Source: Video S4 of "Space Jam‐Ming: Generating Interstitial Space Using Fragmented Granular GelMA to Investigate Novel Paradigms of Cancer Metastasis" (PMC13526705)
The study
The authors pack fragments of gelatin methacryloyl (GelMA) gel into a scaffold with spaces between the fragments, in a soft (about 2.9 kPa) or stiff (about 13.3 kPa) version, and film how human cells grow and move in those spaces.

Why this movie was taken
It appears to show HEK293A-4AST TetR cells, seeded as single cells and grown into spheroids for 5 days. Doxycycline switches on four transcription factors (IKZF1, BTG2, NFE2, IRF8), used to induce what the authors call the adherent-to-suspension transition. In other movies the drug is later removed; here treatment is continued. The view is a single greyscale panel, apparently oblique brightfield, with no fluorescent marker visible. Surrounding gel fragments may also be visible. The caption gives only the file name, so the match rests on the text. Scaffold stiffness, frame interval, scale and when filming began relative to doxycycline addition are not stated for this movie.

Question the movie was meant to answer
What happens over time to the shape of the spheroid and the appearance of its cells while doxycycline is kept on?

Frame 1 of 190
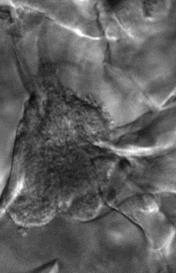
The HEK293A cells have grown into one cohesive spheroid that fills, and takes its shape from, the interstitial space between GelMA fragments. One long flank lies nearly straight along what is probably a fragment face, while the mass narrows at one end and bulges into two smooth, rounded lobes at the other, as expected of tissue growing into whatever room the rigid pieces leave. Its densely granular interior shows no clear single-cell outlines, consistent with closely packed cells held by cell-cell adhesion. Part of the free margin carries a fringe of fine, bristle-like projections, probably filopodia or retraction fibres from surface cells, though small blebs would look similar here.

Gelatin retains integrin-binding sequences, so cells can grip the fragments as well as each other. Doxycycline drives IKZF1, BTG2, NFE2 and IRF8, factors characteristic of blood cells; in other work this set lowers YAP-TEAD activity and integrin and matrix gene expression, letting adherent cells round up and detach. The experiment asks whether sustained induction loosens this mass.

For now the spheroid is intact, with few if any clearly detached cells beside it. Without a marker or known drug timing, this frame cannot show whether the factors are already acting.

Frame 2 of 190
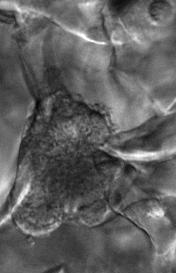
The spheroid is holding its shape and its grip on the surrounding gel over this interval. The cell mass and the GelMA fragments move together, so the displacement is of the whole sample rather than cell migration. Allowing for that, the straight flank, both rounded lobes and the contact beside the curved fragment edge keep their arrangement, which suggests that cell-cell adhesion and confinement by the gel still hold the mass in place.

The finest change is at the free margin, where the fringe now looks more like small knobs than bristles, and the narrow end has a crisper edge. Surface cells may be remodelling their cortical actin, with blebs or short protrusions forming and retracting, but a slight focus change could produce the same look. That makes blebs somewhat more plausible than the filopodia I favoured earlier.

No cell has visibly left the spheroid, so there is no sign yet of an adherent-to-suspension transition.

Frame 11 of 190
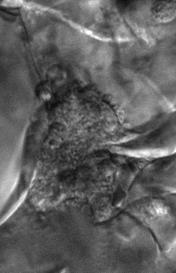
The spheroid is losing its close fit to the gel and drawing inward. Its straight flank has peeled away from the fragment face, leaving a smooth strip that may be fluid or a thin residual cell layer. The larger rounded lobe has pulled back towards the main mass, fastest early in the interval, and both lobes have lost their smooth outlines. The fragments shift much less than the lobe, so the cells are moving relative to the gel. Actomyosin tension pulling on weakened integrin contacts would explain this, though ordinary compaction would too.

Detachment is uneven: cells beside the curved fragment stay attached and draw out into a tapered process along it. At the narrow end, one rounded body and then a second now protrude, and small round outlines appear inside the mass. These are probably individual cells rounding up, as expected early in an adherent-to-suspension transition, but mitotic rounding, large blebs or cells moving into focus remain possible. None has clearly floated free.

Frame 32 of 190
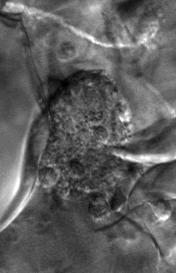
The spheroid is rounding up as a tissue while surface cells begin to separate from it. Relative to the fragments, the larger lobe now barely retreats further, but the lower margin still draws up slowly as the narrow end swells into a smooth dome and loses its knobbly fringe. Cell mass therefore seems to be redistributing, not simply shrinking, as expected when cohesion and cortical tension outweigh grip on the gel. On the flank facing the open gap, bright, rounded bodies bulge out from about frames 16–18 and persist there.

The cell that tapered along the curved fragment has since let go and become a rounded body, weakening my view of it as a stable anchor. Another rounded cell bulges from the former larger lobe, and one body near the narrow end moves away around frames 21–25, then lingers in the gap. It is probably the first shed cell, though a connection outside the focal plane is possible.

Reduced integrin adhesion with cell-cell adhesion retained would fit, and supports an adherent-to-suspension transition; in other work these factors lower integrin genes but leave cell-cell contacts intact (PMC10061822). Dying or mitotic cells also round up, so viability and fate remain unknown.

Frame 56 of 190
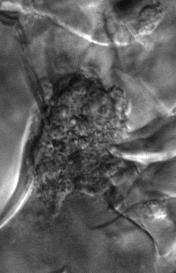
The spheroid's smooth surface is breaking up into individual rounded cells, while the mass as a whole stays together. Along the flank facing the open gap, a cluster of bright, rounded cells swells outward by frame 36, then shifts and partly settles back by frame 56. Their repeated bulging suggests weakened attachments and active cortical contractility, rather than clean release. The dome has become knobbly, and a round cell has lodged between it and the neighbouring fragment since about frame 36.

The rounded cell below the former lobe blurs around frame 40 and is then lost from view; it may have detached or left the focal plane, or rejoined the mass.

The clear strip along the straight flank fills in by about frame 44, and a ragged, tapered extension appears at the lower margin by frames 52–56. Cells are therefore still spreading or being displaced into space, so the earlier retraction was not a one-way loss of contact. Loosening cohesion under continued induction fits, but blebbing from stress or death remains possible.

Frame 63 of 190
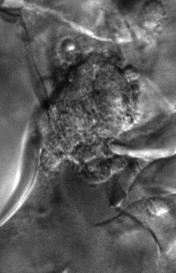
The spheroid is shifting its bulk toward the dome end, through the gap between the curved fragment and the pointed fragment tip. After holding nearly still since frame 32, it moves in a burst from about frame 58: the dome's crest advances and the lower margin follows by a modest fraction of the mass's length, while the fragments barely move. The ragged lower extension I noted at frame 56 withdraws with it, fastest around frames 59–61. Weaker grip on the gel, with remaining cohesion and actomyosin tension pulling tissue into the roomier side, would explain this, and the nearby gel edge stays equally sharp, so refocusing alone would not. That extension was therefore transient, not lasting spreading.

At the retreating margin, a smooth, round bulge stands out by frame 61, then broadens and flattens by frame 63, suggesting a large bleb or a rounded cell being reabsorbed. A small round body also appears beside the curved fragment at frames 58–59 and is gone at frame 60. Rounded cells along the dome's flank likewise bulge, settle and re-emerge.

Beyond the dome, a bright, rounded body appears by frame 60 and stays there. It is probably a shed cell, but it may have come into focus from another plane, and a dead cell could look similar. The interior's individual outlines have faded into fine granularity, which focus alone could cause.

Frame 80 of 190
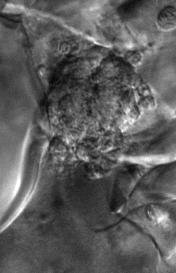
The spheroid keeps moving its bulk into the roomier side while its surface breaks into more individual rounded cells. Relative to the fragment tip, which shifts with the other gel pieces late in the interval, its lower margin draws up further and the dome broadens both ways. This fits residual cohesion and contractility acting on tissue with weak grip on the gel.

Rounded cells crowd the dome's crest by about frames 69–71. One remains at its edge through frame 80, barely attached if at all. From frame 74 the flank facing the gap pushes outward behind a thin, smooth border, then holds small round bodies by frame 80. Large blebs or loosening cells are likelier than lasting spreading, though a thin lamella could look similar.

Broad lobes separated by grooves reappear inside the mass, so the fading I noted at frame 63 was not lasting loss of cell boundaries. The bright body beyond the dome becomes a faint, granular outline; refocusing or deterioration could explain that. The core remains cohesive, so the transition, if under way, is incomplete.

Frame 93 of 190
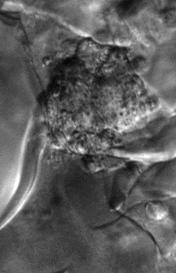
The spheroid is now squeezing its bulk into the roomier pocket until it meets gel again, and its lower end is beginning to be left behind. Lobes at the dome's crest rise and press against the fragment above, while the flank facing the gap, still knobbly at frame 87, fills into a tapered corner between fragments by frame 93. Cohesive tissue under contractile tension, or pushed by proliferation, would conform like this. The free rounding I described earlier has therefore given way partly to confinement.

Below, cells bead into a row of rounded bodies by about frames 87–91. One clump rounds beneath them around frame 89, then flattens along the fragment tip by frame 93, apparently cut off from the main mass, though a gel edge may overlie a connection. Its elongation suggests some remaining grip, or squeezing.

The rounded cell beside the crest stands out clearly at frames 82–84, then blurs without visibly leaving. Small dark spots in the flank could be blebs, vacuoles or dying-cell fragments, so viability remains unresolved.

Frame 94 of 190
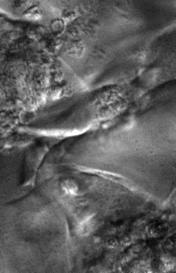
The spheroid has not migrated: the fragment edges, the dark seam between them and the isolated round body below the tip all jump together, so the sample or stage moved. Video S1 of the same study also ends at frame 93, so filming was probably interrupted here, for an unknown time. Much of the spheroid is now cropped out, so its overall shape can't be followed across this step.

Relative to the gel, its flank now stands back from the tapered corner it had nearly reached, with only a thin straight line spanning the gap. The cells may have drawn back, but a different depth would look the same. A rounded cell beside the crest, previously a dark blur, now has a crisp circular outline, and another is distinct at the lower margin. Loose granular cells or clumps also appear beyond the crest, over previously smooth gel. Shedding under weakened adhesion could explain them, but a focus change or an unrecorded interval could too.

The newly exposed area holds a compact granular cluster between fragments and a larger, bumpy cell mass farther away. These are probably separate colonies, not cells just shed here. The clump at the fragment tip is too blurred to confirm my earlier suggestion that it was cut off.

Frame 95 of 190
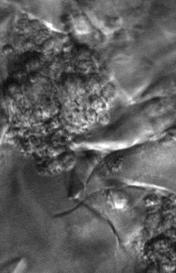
The spheroid is still one cohesive mass, but now looks like a packed cluster of rounded cells. The gel edges, seam and isolated round body jump together, bringing most of the spheroid back into view without cell migration. Small round outlines crowd its crest and flank, and grooves separate broader lobes. Cortical rounding of cells that have lost grip on matrix but keep their neighbours would fit partial progress towards suspension, because in other work these factors leave cell-cell contacts intact (PMC10061822). Sharper focus also makes boundaries clearer.

The focal plane has evidently changed: the compact cluster between fragments fades, the loose clumps beyond the crest mostly vanish, and the neighbouring colony's edge becomes distinct nearer the seam. That weakens my suggestion at frame 94 that those clumps were newly shed cells.

Relative to the gel, a clear gap still separates the flank from its tapered corner, though the mass stays hemmed in by the fragments around it. At the lower end, a clump of rounded cells appears to adjoin the main mass; if it is the clump I thought cut off at frame 93, that separation was probably only apparent or temporary.

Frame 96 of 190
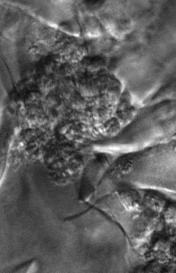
The spheroid remains one cohesive mass, but rounded cells now occupy the tapered corner that had a clear gap in frame 95. After allowing for the shared shift of cells and gel, one sharply outlined cell lies at the flank's lower edge and a darker group sits between a smooth-bordered lobe and the gel. Cells may have been squeezed into this pocket as grip on the gel loosened, though they may have been there already, out of focus.

The focal plane has probably changed again: the rounded cells at the crest give way to a fine granular patch, and the neighbouring colony shows more rounded cells nearer the seam. The crest's changed look is therefore not evidence of shedding or re-adhesion.

The lower clump still adjoins the main mass as a compact lobe, which supports lasting cell-cell cohesion and weakens the frame 93 suggestion of separation.

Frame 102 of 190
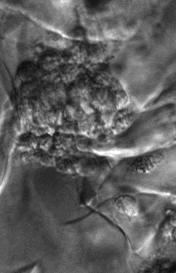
The spheroid is remodelling within its confines, with its lower lobe changing most. From about frame 98 that compact lobe shortens, and by frames 101–102 it lies as a low band of rounded cells reaching beneath the fragment tip, with a groove marking it off from the main mass. The gel barely moves, so the cells are probably being rearranged by contractile tension and weakened grip. The band still appears joined to the spheroid, so the groove is not evidence of separation.

In the tapered corner, rounded cells bulge and change outline between successive frames, consistent with blebbing or neighbour exchange. The crest also ends closer to the fragment above, keeping the mass confined.

The neighbouring colony withdraws from the seam, abruptly by frame 97 and then more gradually, leaving a rounded granular body behind. Contraction with a cell shed or stranded would fit, though focal change may contribute. The small cluster between fragments shifts away from the spheroid and elongates, so it is not fixed to the gel.

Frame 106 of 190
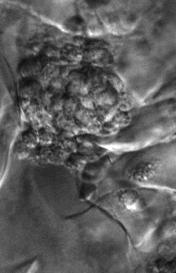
The spheroid's surface is resolving further into individual rounded cells, while the mass stays cohesive and one end of it pushes into a narrow gap. At the tapered corner, one round cell stands out at frame 103 and a second beside it by frame 104; both change outline by frame 106 without leaving. The crest likewise separates into rounded lobes. High cortical tension in cells that no longer spread on matrix would explain this with their mutual contacts retained, although a small shift of the sample at frames 102–103 may have changed the focus and added to the beaded look.

Beneath the fragment tip, the lower band extends a smooth-edged body from frame 103, which becomes a rounded bulge toward the dark wedge between fragments by frame 106. The gel nearby shifts little, so a cell or large bleb is probably being squeezed into the available space. Rounded cells now obscure much of the groove above the band, supporting continuity with the main mass.

The neighbouring colony's near-side body fades or withdraws after frame 104, so its fate is unclear. No cell is clearly shed, leaving any suspension transition incomplete.

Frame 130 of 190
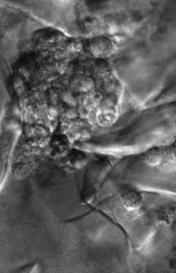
The spheroid is loosening unevenly, with cells redistributing around a core that still holds together. The flank draws back from the tapered corner, most clearly by frame 118, behind a smooth border that ends in one crisply outlined round cell. An oval body beneath it slides back toward the main mass through frame 126. Meanwhile the crest crowds against the fragment above and the lower margin creeps along the curved fragment, so confinement and contractile tension probably still steer the mass.

The lower band breaks into separate rounded cells, and the bulge in the dark wedge is gone by frame 114. A smooth round body then appears beneath the fragment tip, and a similar one lies farther along that gap at frames 126–130. It may be a single shed cell travelling, the best sign yet of detachment, but frames 122–126 don't prove identity.

The small cluster between fragments crosses a gel edge between frames 107 and 112, travelling about one and a half times its own width, then slows beside the isolated round body across the seam. Weak anchorage fits, but crawling or drift cannot be separated, and viability remains unknown.

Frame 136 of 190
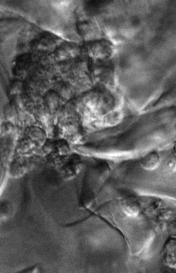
The spheroid is still coming apart into rounded lobes without breaking up. At the flank, the crisp round cell loses its outline from frame 132 as a broader lobe swells beside it, and by frame 136 a groove sets this lobe off from the core while a smaller oval cell sits at the corner. Local contraction among cells that grip each other but hardly grip the gel could push such a lobe outward, though cells rolling through focus would look similar. At the lower end, large round outlines sharpen, and the mass beneath the fragment tip rounds up but remains connected. The interior turns finely granular again, probably a focus effect.

The round body in the gap beyond the tip barely moves relative to the gel, so if it is a shed cell, it has lodged there. Blurred round bodies appear abruptly in the open space beyond the curved fragment at frame 131 and fade by frame 133, with another faint one later. Such brief visits suggest loose, suspended cells, but their source and viability are unknown.

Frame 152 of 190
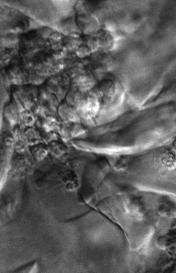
The spheroid's interior is now dividing into separate domains, a deeper loosening than the surface rounding seen so far. Grooves between lobes shift from frame 139 onward, and by frame 152 a sharp, winding cleft runs through the core while a broader one sets off the crest side. Contractile tension pulling groups of still-attached cells apart could open such clefts, but the sharp one appears as the sample shifts at frames 150–152, so a new depth may have revealed it. The flank also becomes notched below the crest. Its corner cell fades around frames 142–143, a round cell stands at the flank's tip by frames 144–146, and the lobe then draws away from the fragment, leaving a smooth, cell-poor strip by frame 152.

The lower end turns into a looser crowd of small rounded cells. Below it, dark granular clumps appear by frames 147–149, and one lies apart near the dark wedge at frame 152. It has probably been shed, although an out-of-focus bridge is possible. Its granularity could mean blebbing or dying cells.

The round body beyond the fragment tip keeps its place through frame 142, and a similar one lies much nearer the tip at frame 143, shrinking to a faint outline by frame 147. If it is the same cell, it was not firmly lodged, as I suggested, but loose enough to move quickly.

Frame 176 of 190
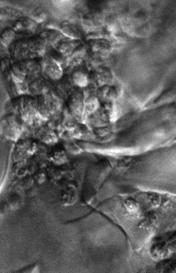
The spheroid has become a loose aggregate of rounded cells and lobes throughout, rather than a core with a beaded surface. The winding cleft shifts and is lost by frame 156, so it wasn't a lasting split. Instead, dark gaps open around many individual bodies, and by frame 176 smooth, round cells stand out deep in the mass. High cortical tension in cells with little hold on matrix would explain this, and contacts between cells may be weakening too, though focus contributes.

The loosened cells also spread into available space. The flank stays withdrawn from the smooth corner pocket until frame 166, then bulges into it within a single frame step, at frame 167; it turns granular, then resolves into a column of small rounded cells by frame 176. So abrupt a move suggests loose cells tumbling in as a group, perhaps from another depth. The lower crowd extends along the curved fragment and reaches the dark clump near the wedge. That clump barely travels, so my frame 152 suggestion of shedding is now less secure; it may be tethered or resting on gel.

Across the seam, granular clumps resembling one already there before this interval lie beside the round body by frames 154–156 and resolve into several separate bodies by frame 168. Some may have come from the neighbouring colony. Their rough texture leaves blebbing or death possible.

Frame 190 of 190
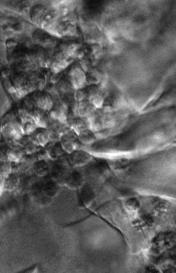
The spheroid ends the movie as a crowded aggregate of rounded cells, still held together and confined by the gel despite continued doxycycline. At the flank, the column of small cells merges into one broad lobe that pushes along the fragment into the corner by frames 181–183, then breaks into separate round bodies by frame 185 before blurring. Labile contacts under high cortical tension could allow this regrouping, though cells moving through focus may contribute.

Near the wedge, the dark clump joins others, shifts back toward the lower crowd and ends among smooth, rounded cells touching the mass, so my frame 152 suggestion of shedding was probably wrong. More rounded cells also fill the space around the fragment tip.

Round bodies appear across the gel edge above the crest from frame 178 and persist in changing groups. They may be escaping cells or cells at another depth. Rounding without wholesale release is compatible with an adherent-to-suspension transition, because in other work HEK293A cells carrying these four factors kept growing in clusters after losing their hold on matrix (PMC10061822). Without an untreated comparison or viability marker the cause remains open.

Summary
HEK293A cells in the spaces of a GelMA scaffold are held by grip on the gel, cell-cell adhesion and the surrounding fragments. In other work, the induced factors lower integrin and matrix expression but leave cell-cell contacts intact, so cells round up and leave the matrix in clusters (PMC10061822). At frame 1 the spheroid is a compact, granular mass moulded to the fragments. By frame 11 a flank has peeled away and the lobed end has pulled back, mostly by frame 8. The mass then holds nearly still from about frame 32 until a second burst, around frames 58–68, moves it into the roomier side, probably drawn by actomyosin tension. Rounded bodies bulge from its flank by frames 16–18 and are plain over the surface by frame 56. After the break at frames 93–96, the mass looks like packed round cells. Its lower band breaks up by frame 130, its flank withdraws from a corner pocket and refills it abruptly at frame 167, and by frames 176–190 it is a loose, confined aggregate. A few bodies may have been shed, but most cells stay together. No clock is shown. The gel's position switches back and forth every 24 frames, on both sides of the break; if that is a day-night cycle, frames are about 30 minutes apart and the movie covers about four days, but this is a guess.

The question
The movie answers this partly. Over the course of continued doxycycline, the spheroid changes from a compact mass with smooth lobes (frame 1) to a rounder, knobbly one (frame 56), then to a crowded aggregate of separately outlined round cells (frames 130, 176 and 190). It does not disperse, and clear release is rare: the round body beyond the fragment tip at frames 126–143 is the best candidate, with uncertain identity. The change in shape is well supported. Sharper cell outlines are partly a matter of focus, especially after frame 94, but fine texture within the core region rises about one and a half times by frame 93 while a nearby gel edge grows no sharper, so focus is not the whole story. Video S2, which carries a "Dox Removed" card, gives some support for a drug effect: a smaller mass sheds round bodies before the card and is smoother, with fewer of them, afterwards. Without an untreated control, drug timing or a viability marker, this movie alone cannot show that the factors caused the change, or exclude death.

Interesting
1. The mass retracts from the gel (frames 2–11) before its interior loosens (frames 130–176). Loss of matrix grip first is what the known action of the factors predicts; the later gaps between cells are not, and may reflect rounding rather than failed junctions. I am moderately sure of the order, less of the cause. Test: image active integrin and N-cadherin over time, with and without doxycycline, and add blebbistatin to test for contractility.

2. Loosened cells seem to regroup: the flank's column merges into a lobe, then separates again (frames 176–185). Retained but labile cell-cell contacts could delay release. Confidence is low to moderate, because cells crossing focus could mimic this. Test: track sparsely labelled nuclei in confocal stacks and block cadherins.

3. Rounded cells gather in corners and around the fragment tip (frames 102–190), so narrow spaces may hold detached cells that would float away in open culture. In Video S1, one mass scatters into round cells by frame 62 while another is still compact at frame 60, so release varies between masses, though their conditions are not labelled. Confidence is low. Test: vary pore size and stiffness, count cells recovered by gentle flow, and stain for viability and caspase activity.

